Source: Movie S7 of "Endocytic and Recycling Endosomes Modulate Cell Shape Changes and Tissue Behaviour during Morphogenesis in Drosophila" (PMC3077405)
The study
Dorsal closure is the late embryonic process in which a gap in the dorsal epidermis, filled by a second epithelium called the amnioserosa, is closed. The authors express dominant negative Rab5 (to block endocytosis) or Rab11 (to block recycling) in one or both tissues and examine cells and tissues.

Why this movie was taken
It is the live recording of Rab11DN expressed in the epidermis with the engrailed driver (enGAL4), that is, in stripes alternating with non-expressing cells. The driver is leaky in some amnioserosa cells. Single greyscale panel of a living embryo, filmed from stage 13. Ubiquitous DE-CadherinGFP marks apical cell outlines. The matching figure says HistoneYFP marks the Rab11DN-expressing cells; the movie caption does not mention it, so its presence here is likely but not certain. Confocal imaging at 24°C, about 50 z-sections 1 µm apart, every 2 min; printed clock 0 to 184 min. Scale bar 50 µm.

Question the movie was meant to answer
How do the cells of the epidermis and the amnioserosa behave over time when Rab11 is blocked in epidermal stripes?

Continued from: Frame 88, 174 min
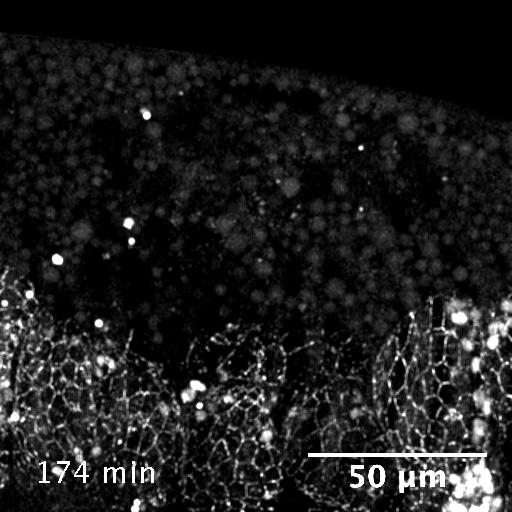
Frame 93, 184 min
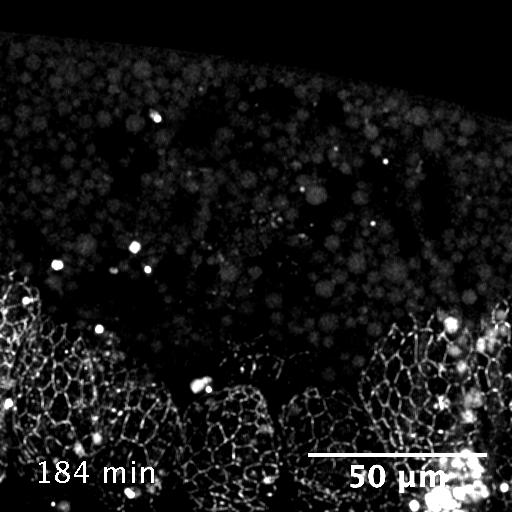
The embryo's fate after 162 min is not recorded. The images labelled 176 to 184 min repeat those of 154 to 162 min, so the rounding lobes and breaking amnioserosa loops are the changes already described, not continued progress.

The final image is the state at 162 min. The epidermis lies in separate lobes with smooth domed ends and DE-Cadherin-rich junctions, a few puncta and short strands of amnioserosa remain above the middle blocks, and yolk fills a gap that has not closed on this flank. Because epidermal junctions persist within the lobes, failure here looks like lost tissue attachment and coordination, not general cadherin loss, although the shallow view at this moment hides deeper amnioserosa and the cells in the grooves. Bright bodies stay at the central notch's mouth, and whether they are detached Rab11DN cells remains unresolved.

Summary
Dorsal closure depends on amnioserosa contraction and epidermal advance, coupled through DE-Cadherin junctions that cells renew partly by Rab11 recycling. Here that coupling fails on the visible flank. From 8 to 64 min amnioserosa cells trade apical area in reversible pulses, while the mid-field front recedes about 17–23 µm and some cells abutting it stretch, one junction from about 22 to 34 µm; one end of the field rises, so rotation contributes. From about 76 to 102 min this row shortens again and the front regains part of its loss, although tilt may contribute. By 108–120 min clefts open along some stripes, dividing the epidermis into blocks. The last visible amnioserosa cells collapse toward the front and fragment by 140 min, with yolk exposed and no coherent sheet above, though a deeper view at 142 min recovers some broken strands. From 142 to 162 min the blocks round into lobes; landmarks in one draw together from about 27 to 21 µm, supporting recoil or inward curling beyond lost imaging depth. Images labelled 164–184 min repeat those of 142–162 min exactly, so the record effectively ends at 162 min, with the gap open and junctions within the lobes intact.

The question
The movie answers this partly. Presumed Rab11DN stripes do not uniformly lag, but the front is uneven (64, 86 min), and marked cells probably sink into grooves as the epidermis splits into blocks (120, 142 min). Cells between the grooves keep their junctions but lose elongation. The amnioserosa stretches, briefly shortens, then disintegrates (64, 102, 140 min), so closure fails up to 162 min. The study's control and epidermal Rab5DN recordings keep a smoother front without such clefts, and its amnioserosa-Rab11DN embryo nearly closes by 194 min, which makes leaky amnioserosa expression alone a less likely cause; drivers and views differ, so causation is not shown. In the younger ectoderm, engrailed-driven Rab11DN fragments junctions only in expressing cells, while dorsal epidermis was relatively resistant to widespread Rab11DN (PMC2763285). Here marker identity is uncertain, and depth changes leave cadherin loss and cell detachment in the stripes unresolved. Failure to add membrane needed for elongation, instead of cadherin loss, is also possible.

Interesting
1. Amnioserosa borders, wavy at 0 min, are mostly straight by 86 min, before the sheet fails. The control recording also straightens, but there the front advances, whereas here some cells are stretched as the front recedes. Straighter amnioserosa junctions carry more tension (PMC6291457). The stretch is clear, a link to failure speculative. Laser-cut recoil over time, against controls, would test it.

2. Cytoplasmic puncta increase about threefold from 54 to 84 min and differ between neighbouring amnioserosa cells. They could be stalled cadherin endosomes in leaky Rab11DN cells, but wild-type amnioserosa also carries DE-Cadherin vesicles (PMC2763285), and focus may change. Confidence is moderate that they are real, low about identity. A separate Rab11DN tag, Rab5/Rab7 markers and an amnioserosa-specific Rab11DN block would test this.

3. Epidermal clefts open by 108–120 min, before the amnioserosa cells nearest them fragment at 132–140 min. Grooving might promote detachment, but more dorsal amnioserosa leaves view from 96 min, so earlier hidden failure could precede both. Order is fairly secure only for the adjacent cells. Cross-sectional imaging with membrane and nuclear markers, plus Rab11DN confined to epidermis, would separate folding from detachment.

